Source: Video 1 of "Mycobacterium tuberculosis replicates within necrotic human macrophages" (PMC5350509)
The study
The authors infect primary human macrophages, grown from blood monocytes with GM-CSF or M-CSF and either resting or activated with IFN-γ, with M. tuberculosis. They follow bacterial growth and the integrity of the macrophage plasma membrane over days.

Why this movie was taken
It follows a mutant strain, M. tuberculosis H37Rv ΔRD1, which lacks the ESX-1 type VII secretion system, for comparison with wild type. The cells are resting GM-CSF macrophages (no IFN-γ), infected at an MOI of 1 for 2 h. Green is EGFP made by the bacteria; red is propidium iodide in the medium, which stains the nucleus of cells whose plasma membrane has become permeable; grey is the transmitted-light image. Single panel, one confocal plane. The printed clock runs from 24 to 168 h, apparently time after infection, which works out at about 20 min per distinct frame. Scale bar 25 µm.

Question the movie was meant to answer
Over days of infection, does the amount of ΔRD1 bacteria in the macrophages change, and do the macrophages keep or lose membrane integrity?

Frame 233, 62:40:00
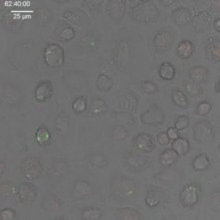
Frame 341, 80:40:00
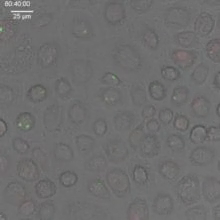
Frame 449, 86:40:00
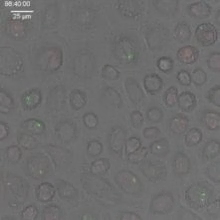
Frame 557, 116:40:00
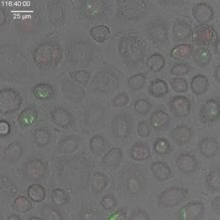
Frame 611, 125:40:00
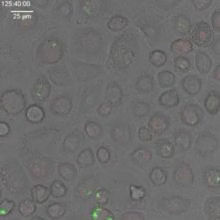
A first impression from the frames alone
Individual hosts appear to hold bacilli for four to five days with no large net gain. Seen: in the sampled frames a macrophage occupies nearly the same place at upper left from about 52 to 168 h, another below it from about 69 to 168 h, and a third at lower left from about 62 to 168 h. Each repeatedly shows EGFP, yet near the end each has only one or a few spots or streaks. Inference: if each is one cell throughout, this is a stronger test than the 18-hour intervals in the notes. At the 42 h doubling cited in the summary, 115 h would allow roughly a six- to sevenfold rise, and that is not apparent in the plane. Restriction, slow growth balanced by killing, or EGFP dimming in acidic phagosomes could each explain it.

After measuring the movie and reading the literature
Three macrophages hold few mutant TB bacteria for days
Three of three chosen human macrophages can be followed for about five days still carrying TB bacteria that lack ESX-1, with at most a modest rise in bacterial signal, and the paper already plots this slow rise for what appears to be one of the three.

Total load per host, division versus killing, and EGFP dimming cannot be tested in this single-plane film. What follows concerns visible signal in three hosts only.

M. tuberculosis without ESX-1 damages its host less, so an intact macrophage might carry it for days. The first reader proposed that three such hosts held bacilli for four to five days with no large net gain.

Persistence holds in 3 of 3. Hourly montages show no replacement of the large upper-left cell (A), the compact cell below it (B) or the broad lower-left cell (C). B stays distinct when infected cell D touches it and rounds up. C can be followed back to 24 h.

'No large net gain' holds only partly. Between 48-72 h and 144-168 h the upper envelope of green area rises about 1.2- to 1.3-fold in A, 1.8- to 2.1-fold in B and 2.3- to 4-fold in C. Focus sharpened over the film. Matching frames for sharpness lowers these to about 1.2, 1.5-1.8 and 1.5-2.5. Only B then gains at both thresholds; C is borderline and A unresolved. B's gain is early, followed by a plateau from about 96 h. A log-linear fit to B gives about 40 h doubling, which counts against slow growth but rests on low early readings. A sixfold rise is not seen in A or B and not excluded in C. At a strict threshold A and C vanish in most frames, even where the paper shows bacilli in C, so flat stretches are weak evidence.

The paper contains the better measurement. Figure S2D follows one ΔRD1-infected cell from 24 to 168 h, about 30 rising to 105 GFP pixels with a dip at 155 h. Position, neighbours and bacilli identify it as C, by inference. It implies doubling in about 80 h, slower after 58 h. The text reports reduced burden and no overall cell death for the mutant. For wild type, Figures 2H and 4A show nearly flat signal before the membrane fails.

The nearest other paper, PMC5319838, measured median doubling above 100 h in live human macrophages. RD1-dependent replication is also published.

Best explanation: slow or limited net growth in long-lived hosts, made to look flatter by plane and compression. The cause, and any role of ESX-1, is untested here. All that is left as new is two unplotted example cells, A and B.

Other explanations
1. True stasis for long periods: about 12%. For: A is flat overall; B is flat from about 96 h. Against: B's early rise and the S2D rise.
2. Division balanced by killing: about 10%. Cannot be separated from slow growth; needs a replication clock. Complete balance is disfavoured by S2D.
3. EGFP dimming in acidic compartments: about 5%. Untested. B's peak green is higher late than early, against progressive dimming there, though focus also changed.
4. Substantial growth outside the imaged plane: cannot be excluded for A or B; in C the paper's panels show similar loads at 100-168 h, but they too may be single planes.
5. Focus drift creating B's rise: partly true. Matching reduces it from x1.8-2.1 to x1.5-1.8 but does not remove it.
6. Cell replacement: <5%, given hourly and 20-min continuity.

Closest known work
PMC5350509 (source; all main figures, the supplement text and the Fig. S2 page opened): same movie and same kind of measurement on what appears to be host C. It does not plot A or B.
PMC5319838 (opened), nearest other paper: individual human monocyte-derived macrophages by time lapse; median Mtb doubling >100 h in live cells (n=101), slope not different from zero, versus about 21-25 h in dead cells. Same: live hosts with little net growth. Differs: no ΔRD1 in the passages read.
PMC7710011 (opened): replication in iPSC macrophages is RD1-dependent over 72 h; population snapshots.
PMC10515436 (opened): high-content imaging of ΔRD1 in human macrophages up to 72 h; higher ΔRD1 replication without CYBB.
PMC9600446 (abstract only): intracellular growth varies between macrophages, linked to iNOS.
Left as new: only two more unplotted example hosts, A and B.

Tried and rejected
NCC tracking drifted off A, discarded. G-(R+B)/2 misses yellow spots over red in A and C. Threshold 8 is too strict for A and C. My first reading, that B grows steadily and C clearly gains, was narrowed: B is flat after about 96 h and C is borderline after focus matching. D as a growth example: p90 area 20-43 px at 60-84 h to 90 px at 108-120 h, then rounding; its later drop is confounded. Video 2 as a growth control: cell 2 does not rise and cell 1 rises then falls, so it is not a usable control.

